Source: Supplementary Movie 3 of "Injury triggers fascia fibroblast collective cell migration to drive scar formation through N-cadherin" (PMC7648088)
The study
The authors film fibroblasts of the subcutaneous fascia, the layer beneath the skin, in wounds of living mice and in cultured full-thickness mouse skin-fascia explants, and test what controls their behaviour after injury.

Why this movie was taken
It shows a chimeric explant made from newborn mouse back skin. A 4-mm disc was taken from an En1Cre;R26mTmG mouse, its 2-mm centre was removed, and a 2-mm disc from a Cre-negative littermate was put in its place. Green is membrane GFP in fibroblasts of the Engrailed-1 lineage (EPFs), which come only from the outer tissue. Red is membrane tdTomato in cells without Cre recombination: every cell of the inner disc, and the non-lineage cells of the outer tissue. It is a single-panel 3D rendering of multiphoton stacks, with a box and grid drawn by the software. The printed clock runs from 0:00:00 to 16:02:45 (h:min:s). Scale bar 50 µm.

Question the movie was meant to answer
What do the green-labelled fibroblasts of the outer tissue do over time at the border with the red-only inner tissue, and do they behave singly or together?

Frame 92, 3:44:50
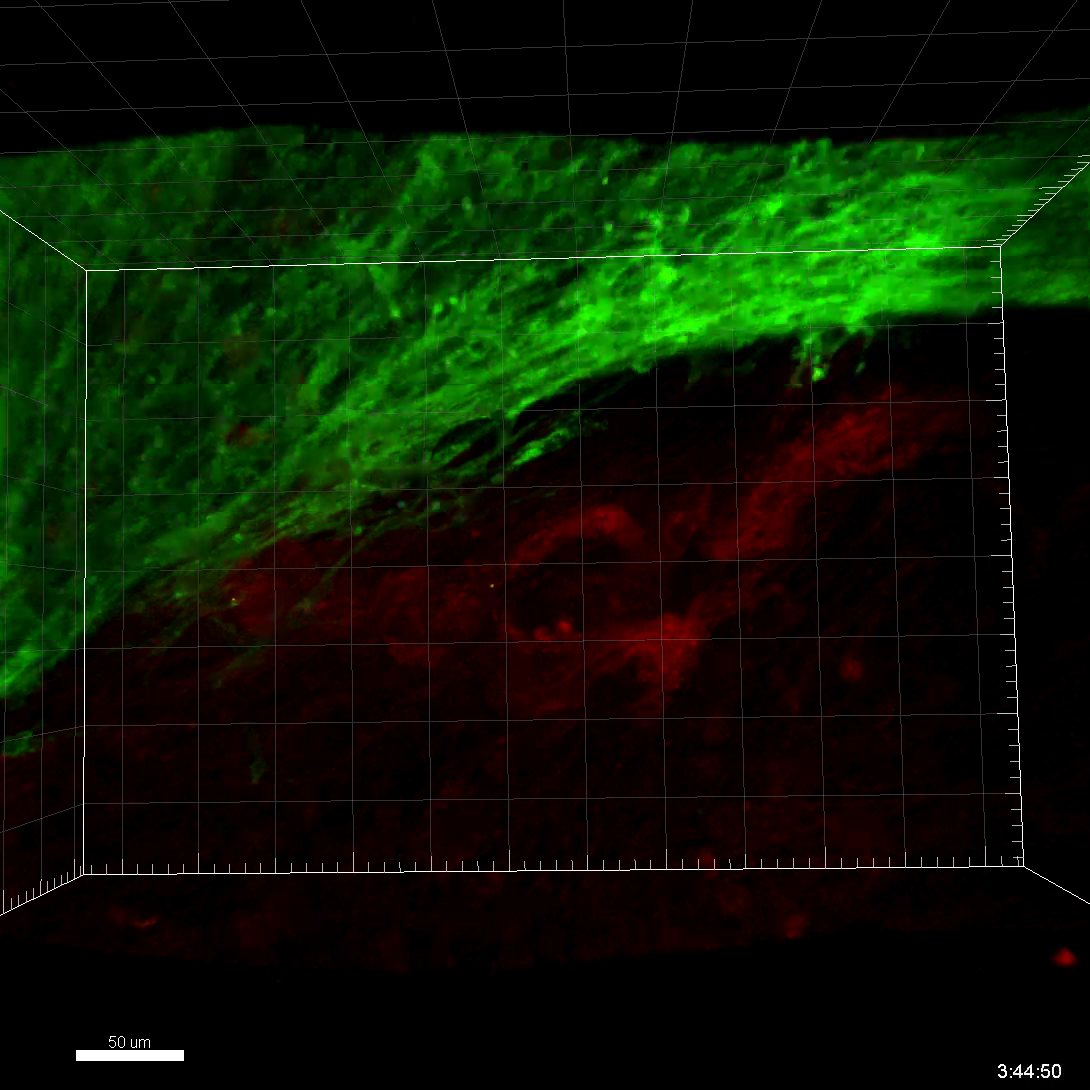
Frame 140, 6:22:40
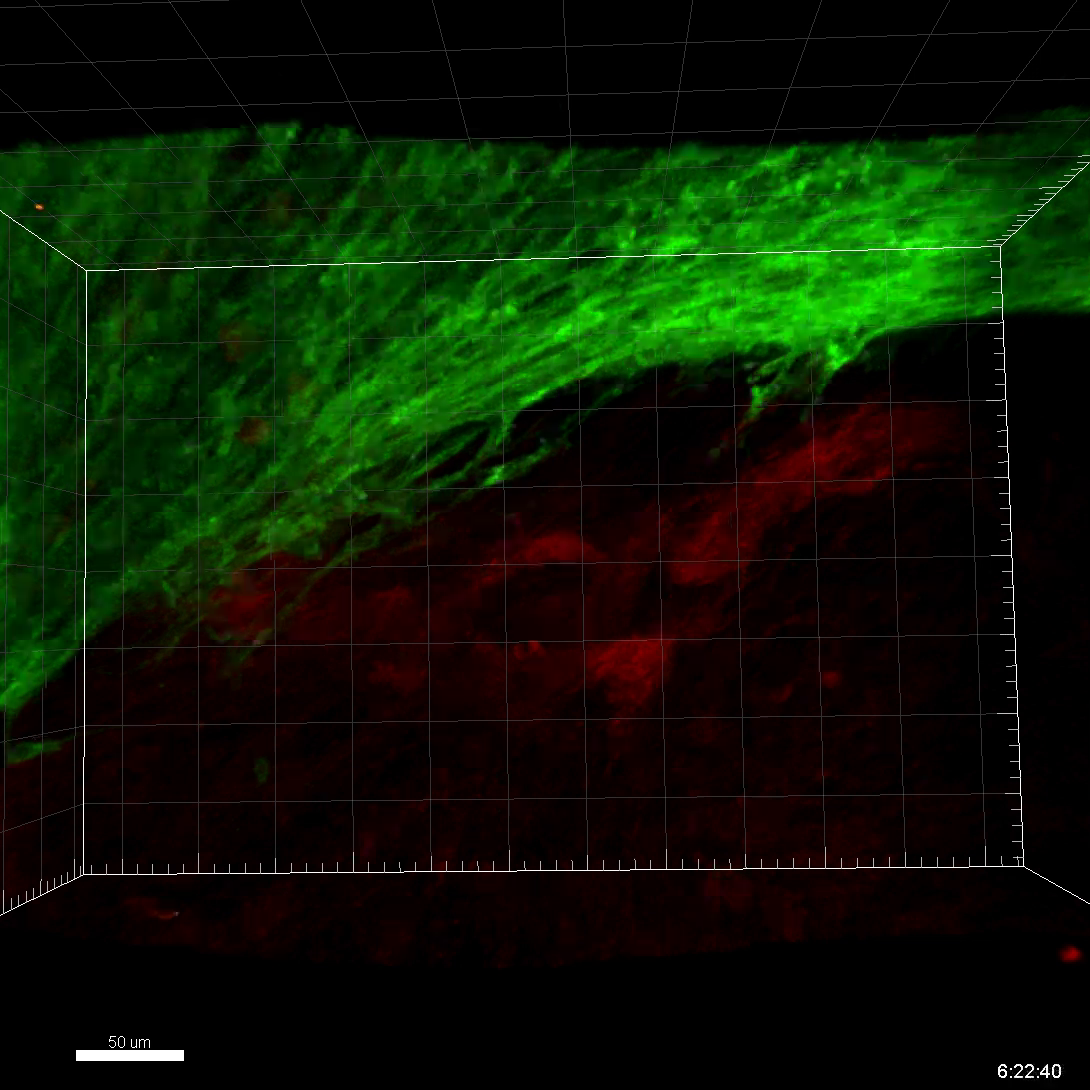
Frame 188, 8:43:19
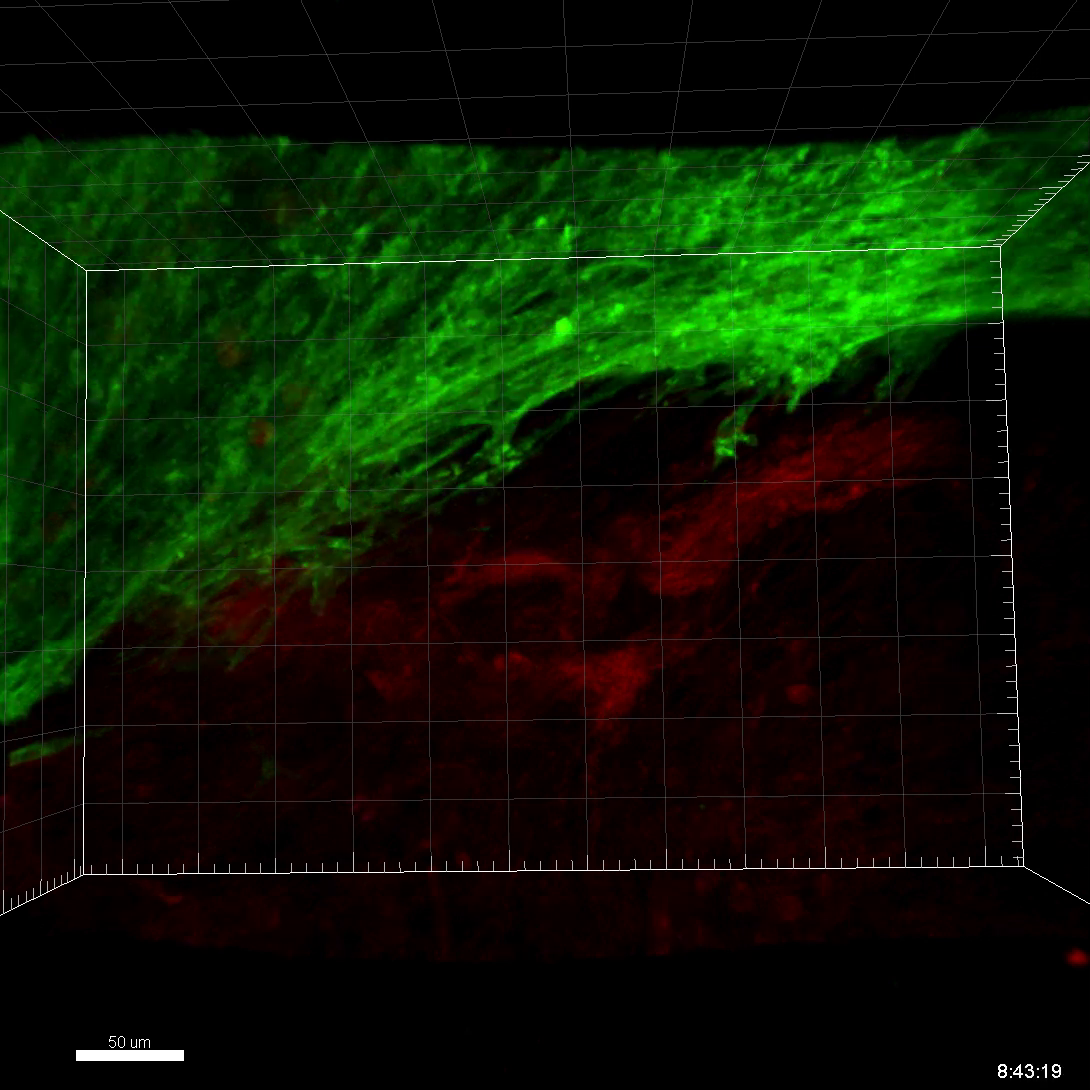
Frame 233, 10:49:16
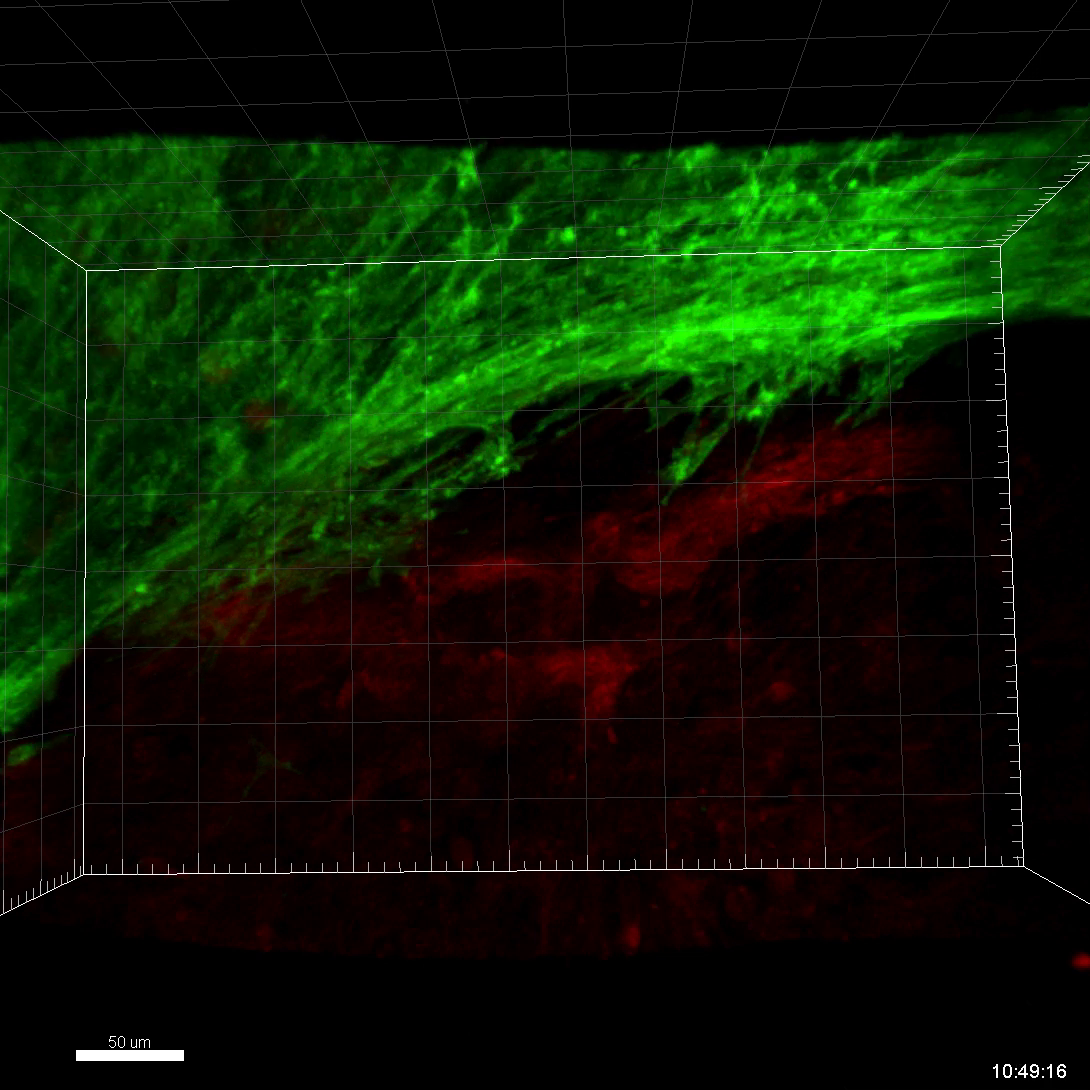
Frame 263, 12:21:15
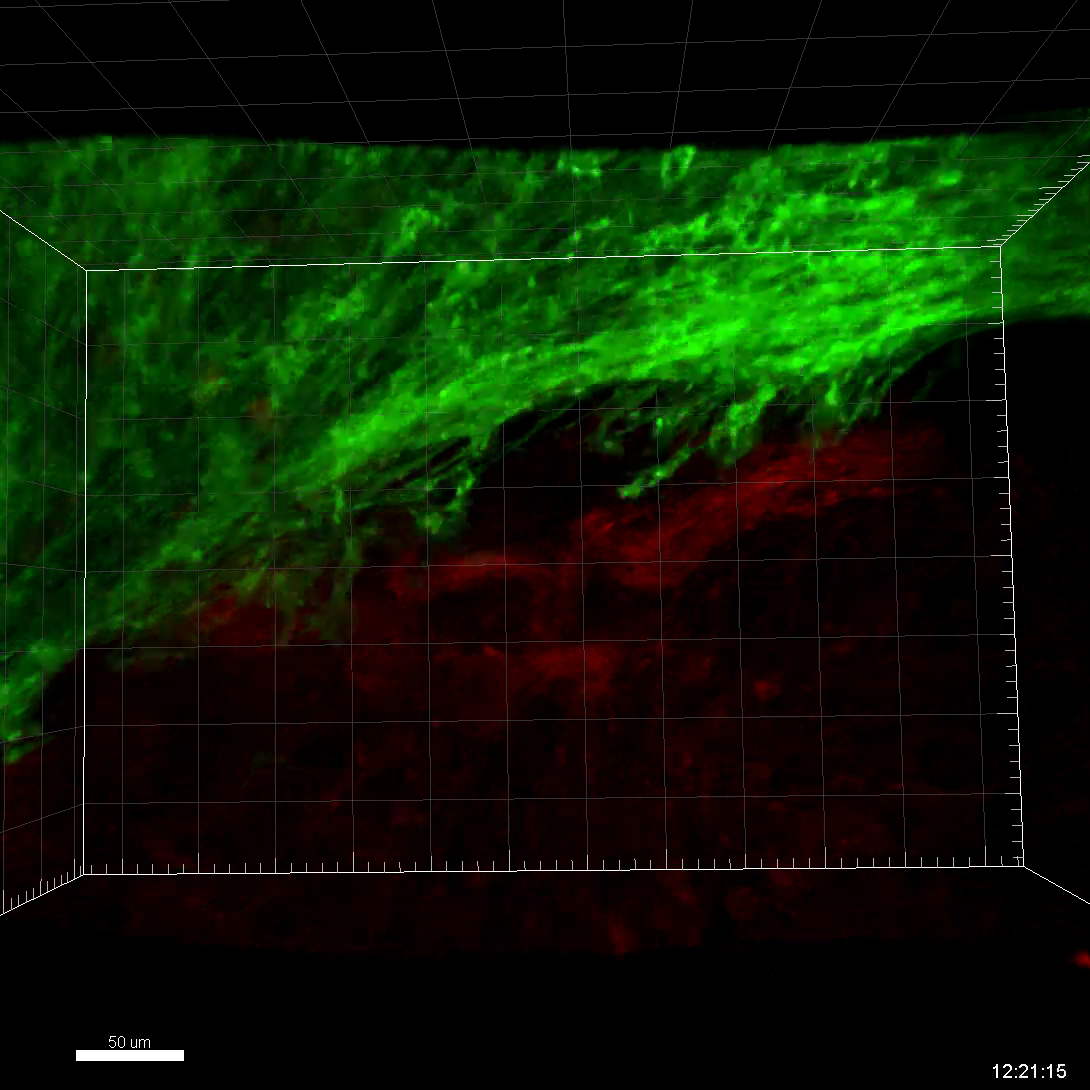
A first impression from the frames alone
The inner tissue shears along the border, starting before EPFs visibly overlie its edge across the gap. Seen: tdTomato-positive landmarks near the gap slide along the border by tens of micrometres, fastest from about 4 to 8 h, while the rim and its cusps stay nearly in place. EPFs first overlie the facing edge at about 9:42. Landmarks where the tissues already met move less, so the tissue between shortens. Inference: pulling could come from the joined part of the border, from contractile GFP-negative cells in the disc, or through unlabelled matrix spanning the gap. Swelling or settling is also possible. The recipient tissue is therefore not a passive target.

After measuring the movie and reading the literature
Grafted tissue slides along its border during invasion
In the one grafted skin-fascia explant filmed, the free flank of the inner tissue slid about 11-33 µm along the border (8 of 9 tracked landmarks), toward the place where the two tissues already touched, hours before labelled fibroblasts overlay its facing edge; what drives the slide was not tested.

What cannot be said first: no test of cause exists here. There is one grafted explant, no myosin block, no killed or lone tissue, and no depth data.

The movie was made to show green fascia fibroblasts (EPFs) of an outer ring entering a red-only grafted disc. The first reader noticed that the disc moves. It does. For 3.7 h everything, debris included, shifts together: drift. Then the disc's free flank slides along the border. By 8.2 h, 8 of 9 landmarks have slipped more than 10 µm, whether measured against rim or debris, and 126 of 127 trackable flank patches have too, against 1 of 195 in the preceding period; 94 of 221 later patches could not be followed. The ninth landmark sits at the left, where ring and disc already touch. Slip starts between 4.0 and 4.7 h, is fastest to about 6 h and is flat by 10-11 h. It is deformation, not rotation: a rigid fit explains almost nothing, tissue near the join shortens by 23%, and the strap beyond stretches by 11%. Slip dies away deeper into the view.

Three details differ from the first reading. The gap holds dim red material that moves with the disc. The slip precedes EPFs overlying the facing edge, but not EPF protrusion into the gap at about 2.6-4 h, nor contact at the left from time 0. The rim itself moves later.

Contraction is the likeliest cause. Whether it is centred on the join or generated by the graft is close to even. Flow converges on the join and leading EPFs there move with the graft, but compression is spread well into the disc, and the disc's own fibroblasts are red too. Pulling straight across the right gap fits poorly, as the flank moves slightly away from the rim. Settling and projected tilt are not excluded.

No other movie has a graft. Unlabelled tissue converges with labelled cells in the back-skin explant, and more weakly in the oral one, so oral tissue is not a clean negative.

An earlier estimate that the right-hand EPF aggregate is largely carried by the graft is withdrawn: its tip position depends on threshold and window. At the left, 29 green patches moved 20-22 µm, like nearby red tissue.

Supplementary Fig. 6d shows the red landmarks shifting, uncommented; the text describes only invasion. Fig. 2 and Fig. 7 do not show the chimera. Contraction-led deformation before cell entry and fascia dragging are known. The slide of a recipient graft along its seam was not found in the papers searched: a new case of a known kind, in one explant.

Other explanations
(a) Graft-autonomous contraction or curling of the fascia surface (0.35). For: spread compression; slip high in the upper screen band and nil low, as for a superficial layer over a deep one; explants of this kind curl and contract (Fig. 2a); red tissue converges in Movies 4 and 9. Against: the sink lies at the joined side, but the view covers only a corner of a 2-mm disc.
(b) Passive swelling, settling or elastic relaxation (0.15). For: a punched disc fitted in a hole, and drift in the first hours. Against: relative slip begins at 4-4.7 h, after that drift, and accelerates before decaying. Not excluded without killed tissue.
(c) Out-of-plane tilt projected by the perspective view (0.1 as sole cause). Against: neighbours shorten and lengthen in one band. Depth-dependent tilt is not excluded.
(d) In-plane whole-disc rotation, stage drift or tracking artefact: rejected (rigid fit; debris reference and forward-backward check; visible by eye).
(e) EPFs pulling straight across the right gap: unlikely as main cause, since the flank moves along and 3-7 µm away from the rim; invisible processes remain possible.

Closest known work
Nearest in sequence: PMC4799373 (Sakar 2016, passages opened): gap closure in fibroblast microtissues begins with contractility-driven whole-tissue deformation, then tangential migration at the edge and entry. Same: deformation before entry. Differs: one collagen-gel tissue, contractility tested with inhibitors.
PMC8396603 (passages opened) and PMC10461395 (passages opened): fascia fibroblasts drag matrix, vessels and nerves into wounds. Same: tissue-scale transport. Differs: donor fascia moving into a wound, not the recipient graft.
PMC7648088 (source, opened): same movie; graft motion not described.
PMC6478854 (abstract opening only): long-range deformation fields from fibroblasts.
Correa-Gallegos 2019 Nature: cited in the reviews, not opened.
Left as new: measured slide of the recipient graft along its seam, in 1 explant.

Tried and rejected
WITHDRAWN: my earlier figures for the right EPF sprout (70 µm along, 41 shared, 15 across; 'over half shared'). Re-measured at three thresholds, its along-border travel over 4.0-11.2 h is 32-47 µm and across 9-16 µm, against 39 and 3 µm for the strap, but over 4.0-7.5 h it ranges 1-31 µm with threshold, and the measuring window's left edge (x 690) may cut off the tip late. The sprout's carried share is unmeasured.
First PIV run gave no output, repeated smaller. The averaged-rim slip curve jumped when tracks dropped out; replaced by rim point M and debris. Low-panel tracks deep710, deep795 and deepL140 score 0.40-0.56 and are not relied on; they moved differently from the flank. Rotation, drift and repeated frames rejected. The oral movie as a clean negative control: rejected, it also contracts.

